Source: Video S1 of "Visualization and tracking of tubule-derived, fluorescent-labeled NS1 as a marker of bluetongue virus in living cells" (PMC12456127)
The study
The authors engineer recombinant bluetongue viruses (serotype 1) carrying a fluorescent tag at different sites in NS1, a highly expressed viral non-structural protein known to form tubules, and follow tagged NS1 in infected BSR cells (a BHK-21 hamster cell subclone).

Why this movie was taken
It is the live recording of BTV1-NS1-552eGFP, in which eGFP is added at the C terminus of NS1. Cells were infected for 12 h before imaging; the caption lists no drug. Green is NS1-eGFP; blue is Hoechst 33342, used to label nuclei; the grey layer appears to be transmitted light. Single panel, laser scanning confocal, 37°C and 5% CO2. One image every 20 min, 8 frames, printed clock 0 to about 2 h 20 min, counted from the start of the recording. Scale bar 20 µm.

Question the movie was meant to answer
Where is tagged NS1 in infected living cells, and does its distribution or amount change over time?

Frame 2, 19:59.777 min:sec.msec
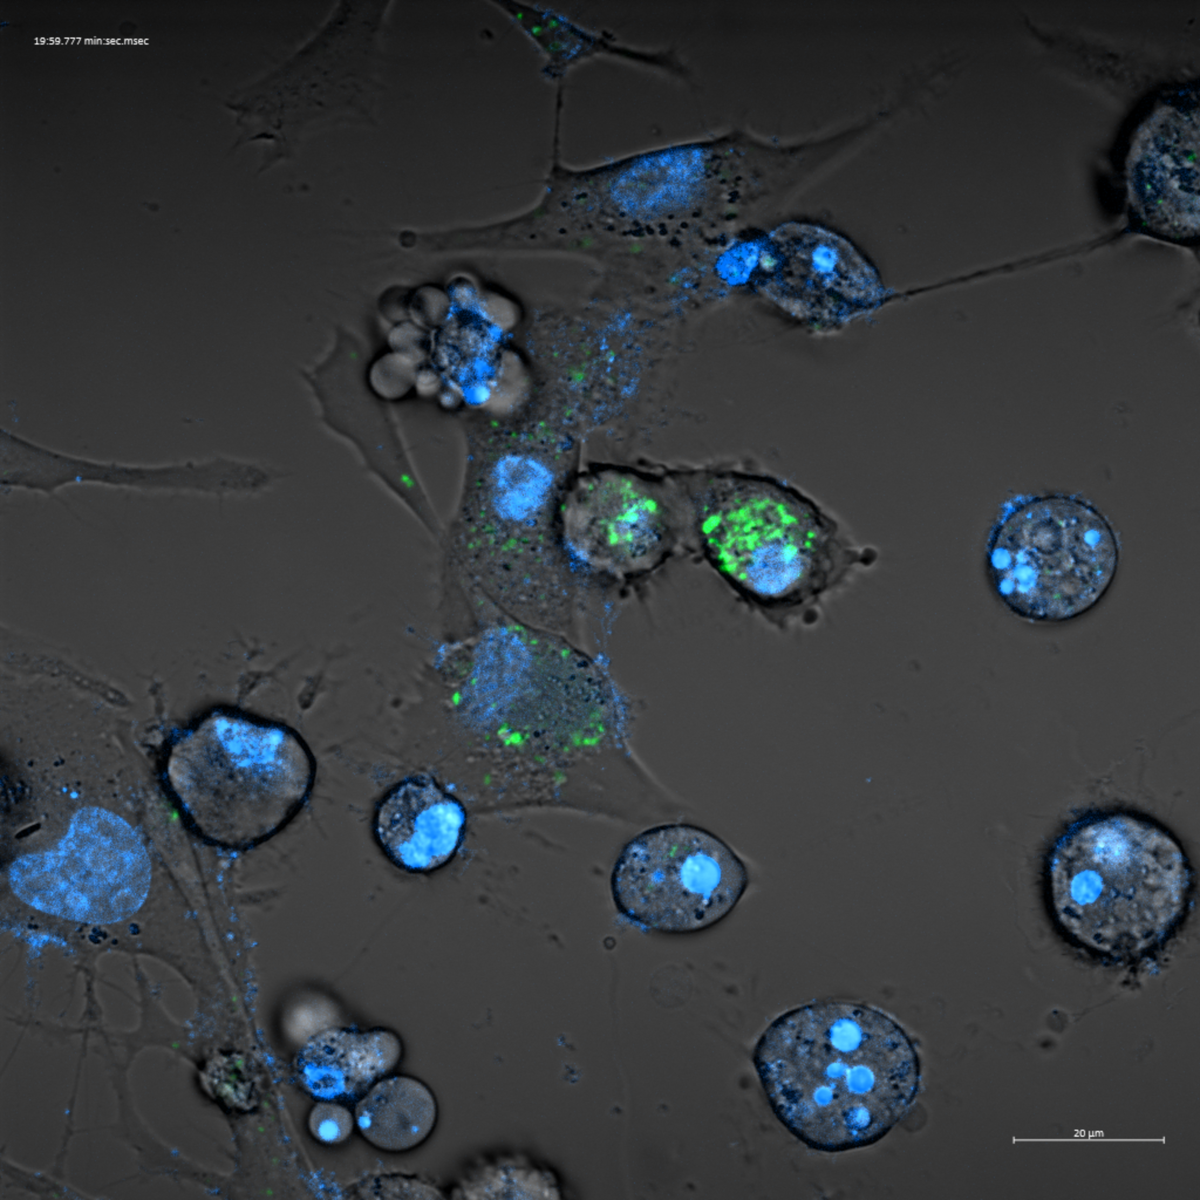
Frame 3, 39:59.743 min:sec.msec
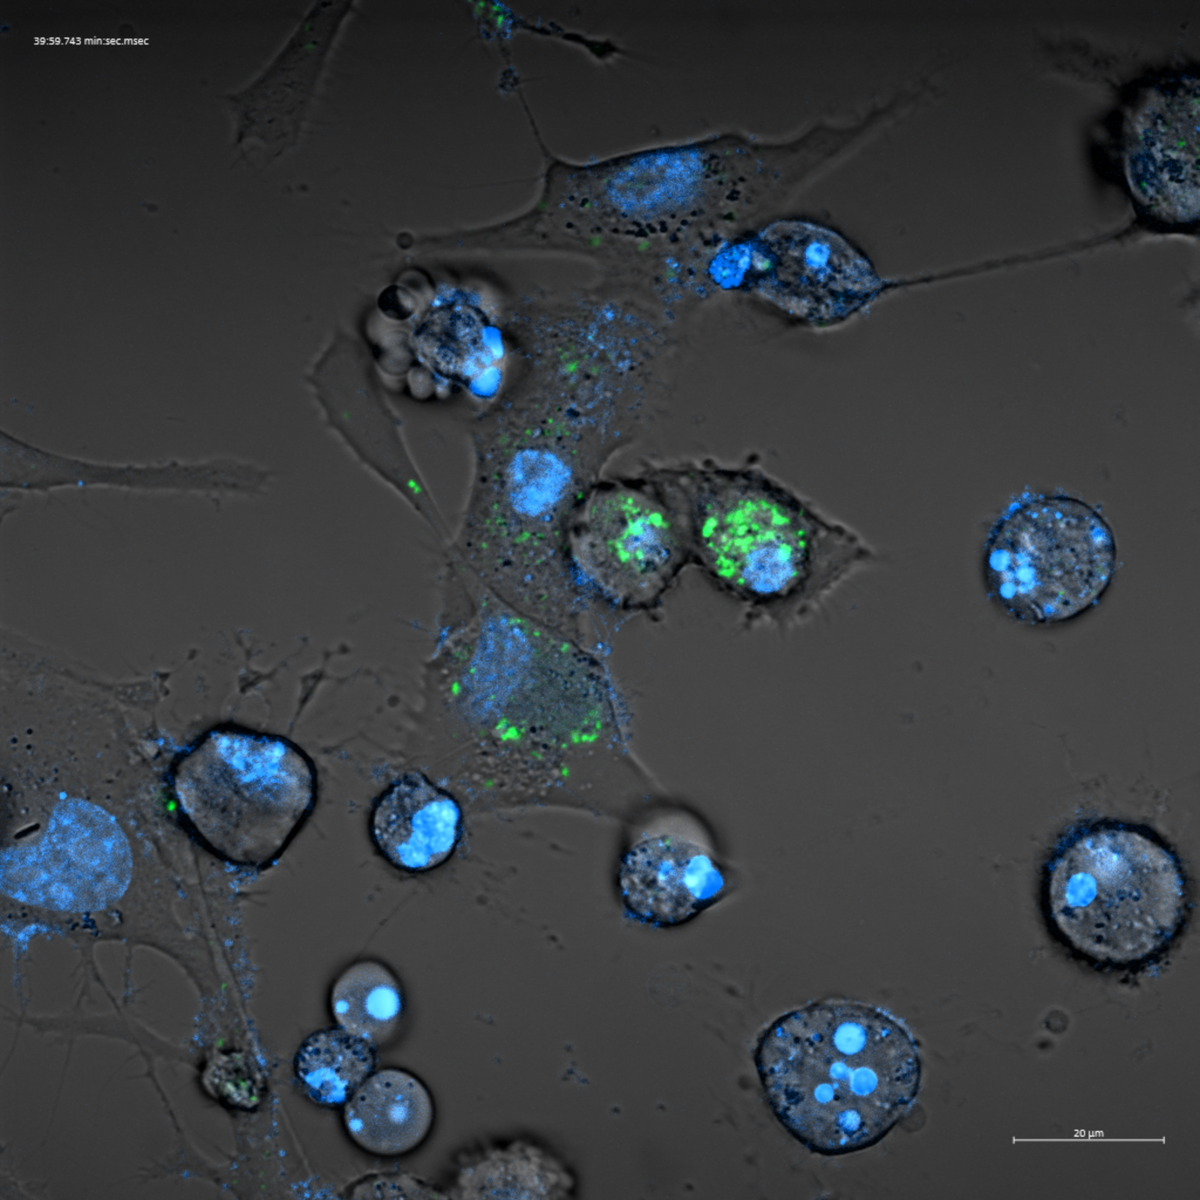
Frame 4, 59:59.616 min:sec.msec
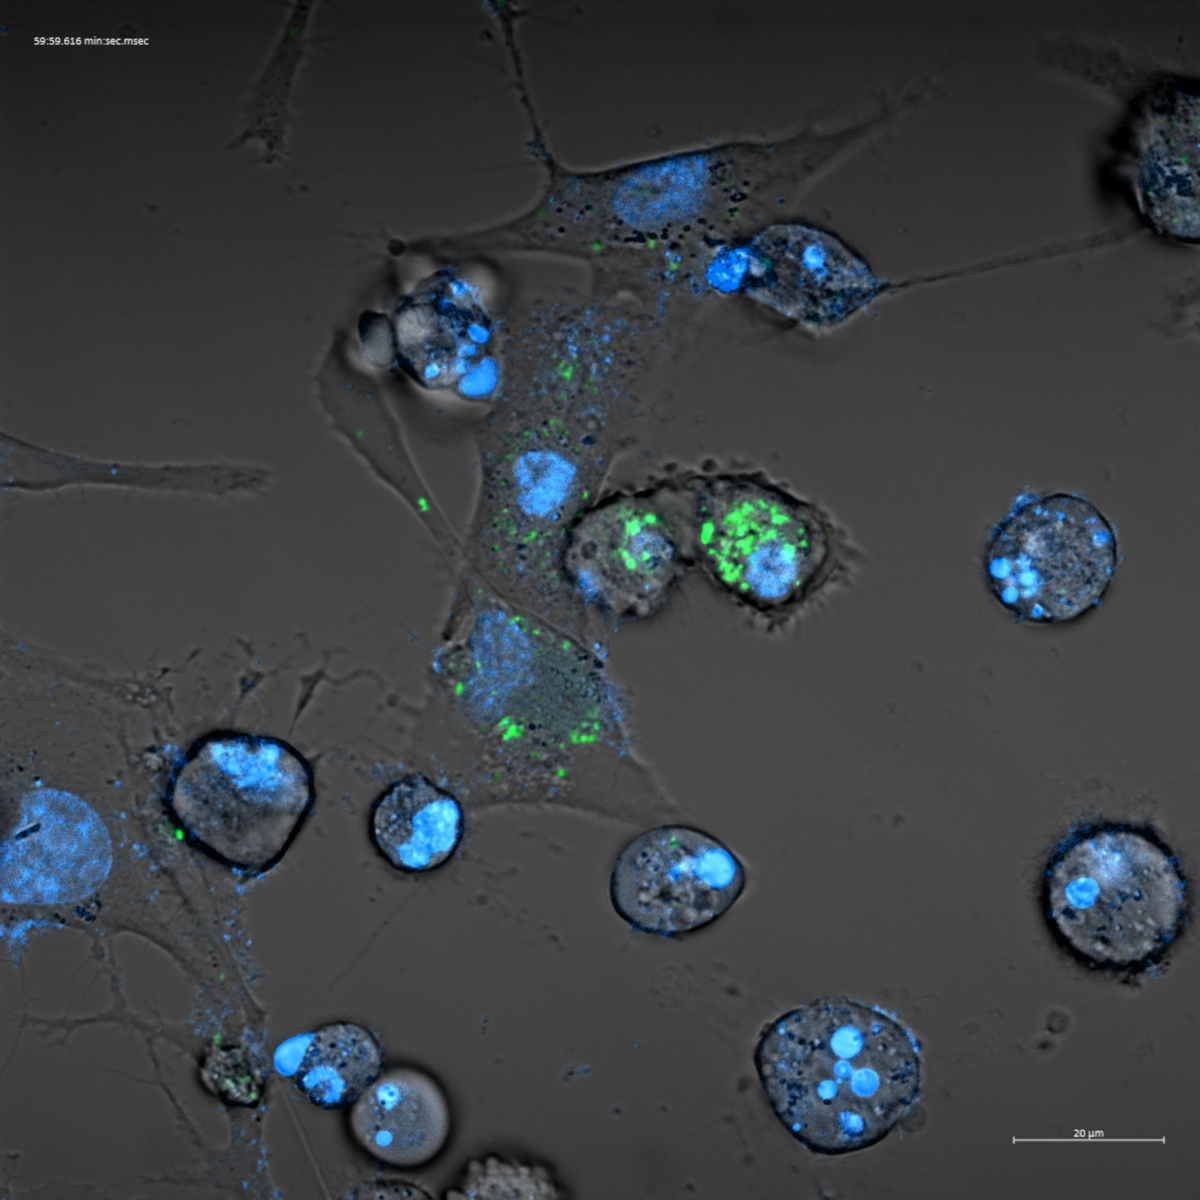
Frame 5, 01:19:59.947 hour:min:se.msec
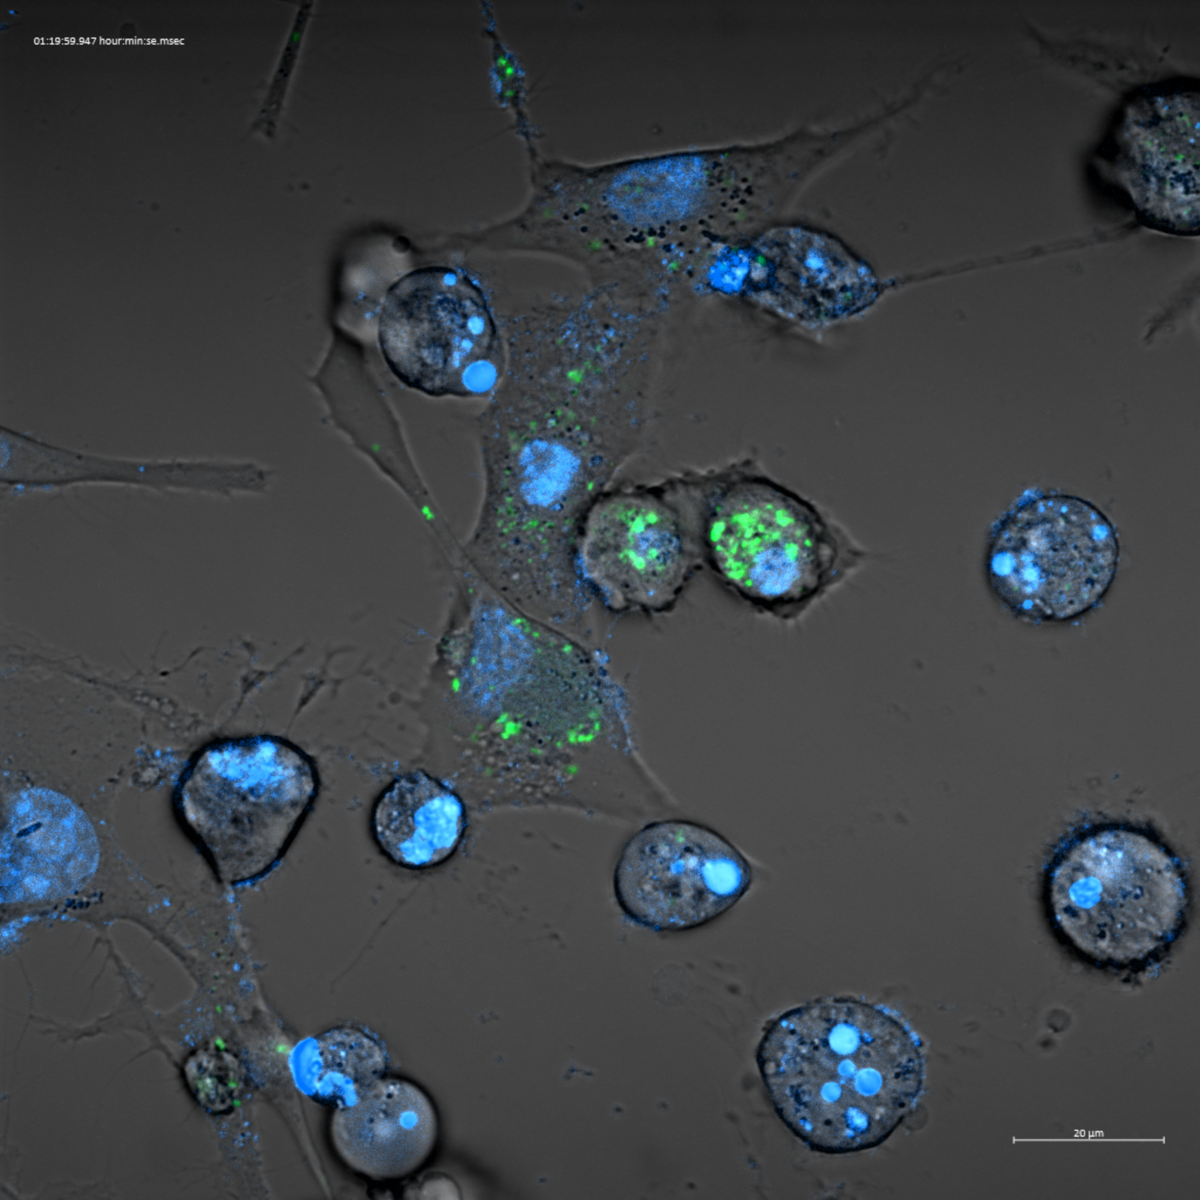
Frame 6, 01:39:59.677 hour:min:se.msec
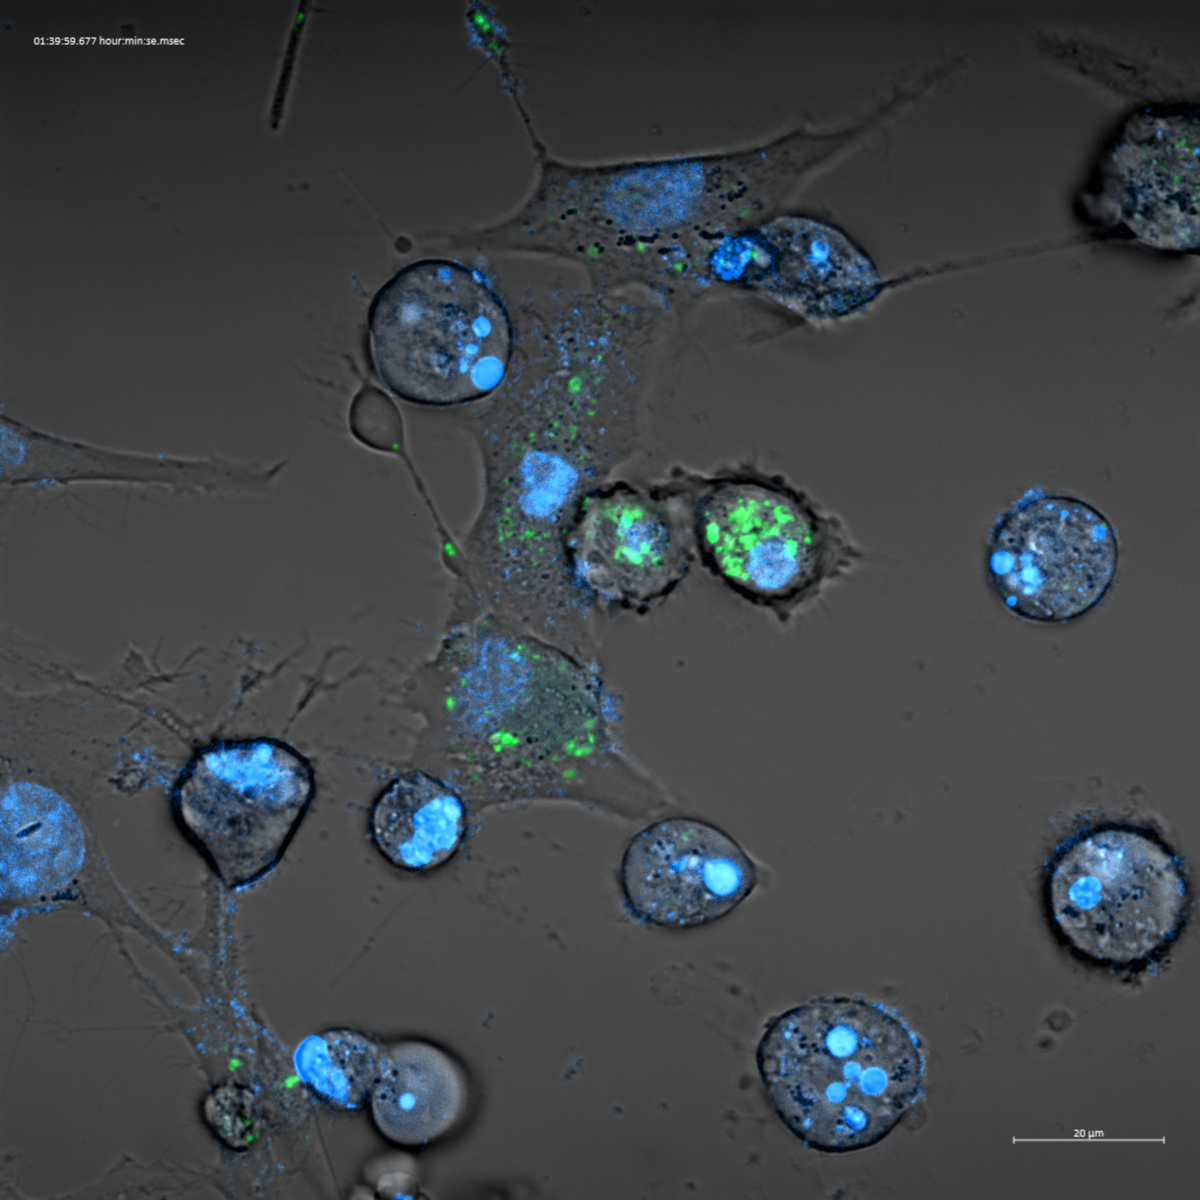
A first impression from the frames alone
A compact NS1 focus travels toward the cell body while the arm is spread, collapsed and re-spread. Seen: a bright focus lies progressively closer to the cell body, including while the broad arm end is spread. At 2 h a similar focus is at the body edge as the arm has re-extended. Arm retraction alone does not explain the earlier steps. Inference: minus-end-directed microtubule transport or cytoplasmic flow could deliver peripheral NS1 to the perinuclear pool. Identity across 20 min gaps is uncertain, most of all in the last long steps.

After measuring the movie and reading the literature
Viral protein clump slides inward along cell arm
In one cell arm, a bright clump of a bluetongue virus protein moved inward to beside the nucleus in about two hours, which the authors already mark with arrowheads in their figure; what moved it cannot be told from images taken 20 minutes apart.

What cannot be tested comes first: there is no microtubule label, no inert tracer and no fast imaging, so the cause of the movement stays open. The count is one focus in one arm of one cell.

Bluetongue virus NS1 builds tubules that collect beside the nucleus. The first reader noticed a bright NS1-eGFP focus in a long arm, moving inward even while the arm was spread. That is correct. The focus goes from 29.5 to 7.5 µm from the nucleus centre in 2 h 20 min. During the first 80 minutes the arm does not shorten: its outer corner, placed by eye, stays 41-46 µm from the nucleus while the focus advances from 29% to 52% of the way. Retraction does not explain those steps. From frame 2 it is a doublet of steady size. At frame 6 the arm is a bulb on a beaded thread with the focus inside a bead. At frame 7 a matching doublet lies at the body edge, where little green was before; that the two are the same is probable, not proven. In frame 1 either of two weak foci could be the parent.

Several measurements argue against a simple account. A dimmer focus in the same arm moves inward with the bright one in frames 3-5, but over all intervals their steps agree in sign only 4 of 7 times and correlate at -0.6. That speaks against one flow carrying everything, although the dim focus is itself uncertain in frames 1-3 and blurred in frame 7. Net speeds are low for a motor, 0.06-0.5 µm/min, and the fastest steps coincide with arm collapse. In the nocodazole movie one arm keeps its foci, yet faint traces still move; in the 534eGFP movie one undrugged arm keeps its cluster for 18 frames. Of 18 automatic links in three arms of that movie, 7 went inward, 3 outward and 8 neither. I put intermittent microtubule transport at about 50% and passive carriage at about 35%.

The finding is already printed. The red triangle in Figure 5a follows this very focus into the body, and Figure 5b gives a second example. Figures 4 and 6 show no live movement. Nocodazole-sensitive perinuclear movement is also known for rotavirus viroplasms. What remains is small: the track was measured, arm shortening was excluded for the early steps, and one dim focus did not follow.

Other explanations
(1) Passive carriage: lamellar flow in frames 1-5, arm contents squeezed inward in frames 5-7: about 35%. For: focus inside a bead at frame 6, both foci inward in frames 3-5. Against: dim/bright step ratios are -0.77, 5.9, 1.1, 2.0 over frames 1-5 and -0.37 for frames 6-7, so a uniform flow of the whole arm is not supported; separate flows on each side of the pinch remain possible. (2) Different foci appearing and vanishing: about 10%, mainly frames 1-2 and 6-7. Against: doublet shape and brightness. (3) Arm retraction alone: about 3%; the outer corner did not retract in frames 1-5. (4) Drift, display or decoding artefact: under 2%.

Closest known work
PMC12456127 (source, opened): same focus, same frames, arrowed and read as microtubule-dependent movement. Left as new: only the measurements, the arm-length check and the second focus. PMC3479128 (opened in passages): rotavirus viroplasms imaged every 20 min move to the perinuclear region and fuse; perinuclear condensation is inhibited by nocodazole. Same kind of event, different virus and structure. PMC6322900 (opened in passages): under 3% of polyQ aggregates show directed, nocodazole-sensitive runs, about 1 µm/s; the rest diffuse; not viral. PMC2535565 (not opened, abstract): slow actin retrograde flow in the lamellum, a possible passive carrier.

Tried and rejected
Shared flow of both foci, which I first favoured: weakened by step correlation -0.6 and unequal step ratios. Drift as cause: rejected. Phase correlation of cell regions: inconsistent because cells deform. Handover from the body's own cluster at frame 7: not supported. Nocodazole arm as a decisive control: rejected; an undrugged arm also retains foci and the drugged arm ends as an isolated fragment. Repeat in other S1 arms: none clear. Organelles in the arm as passive tracers: none resolvable.

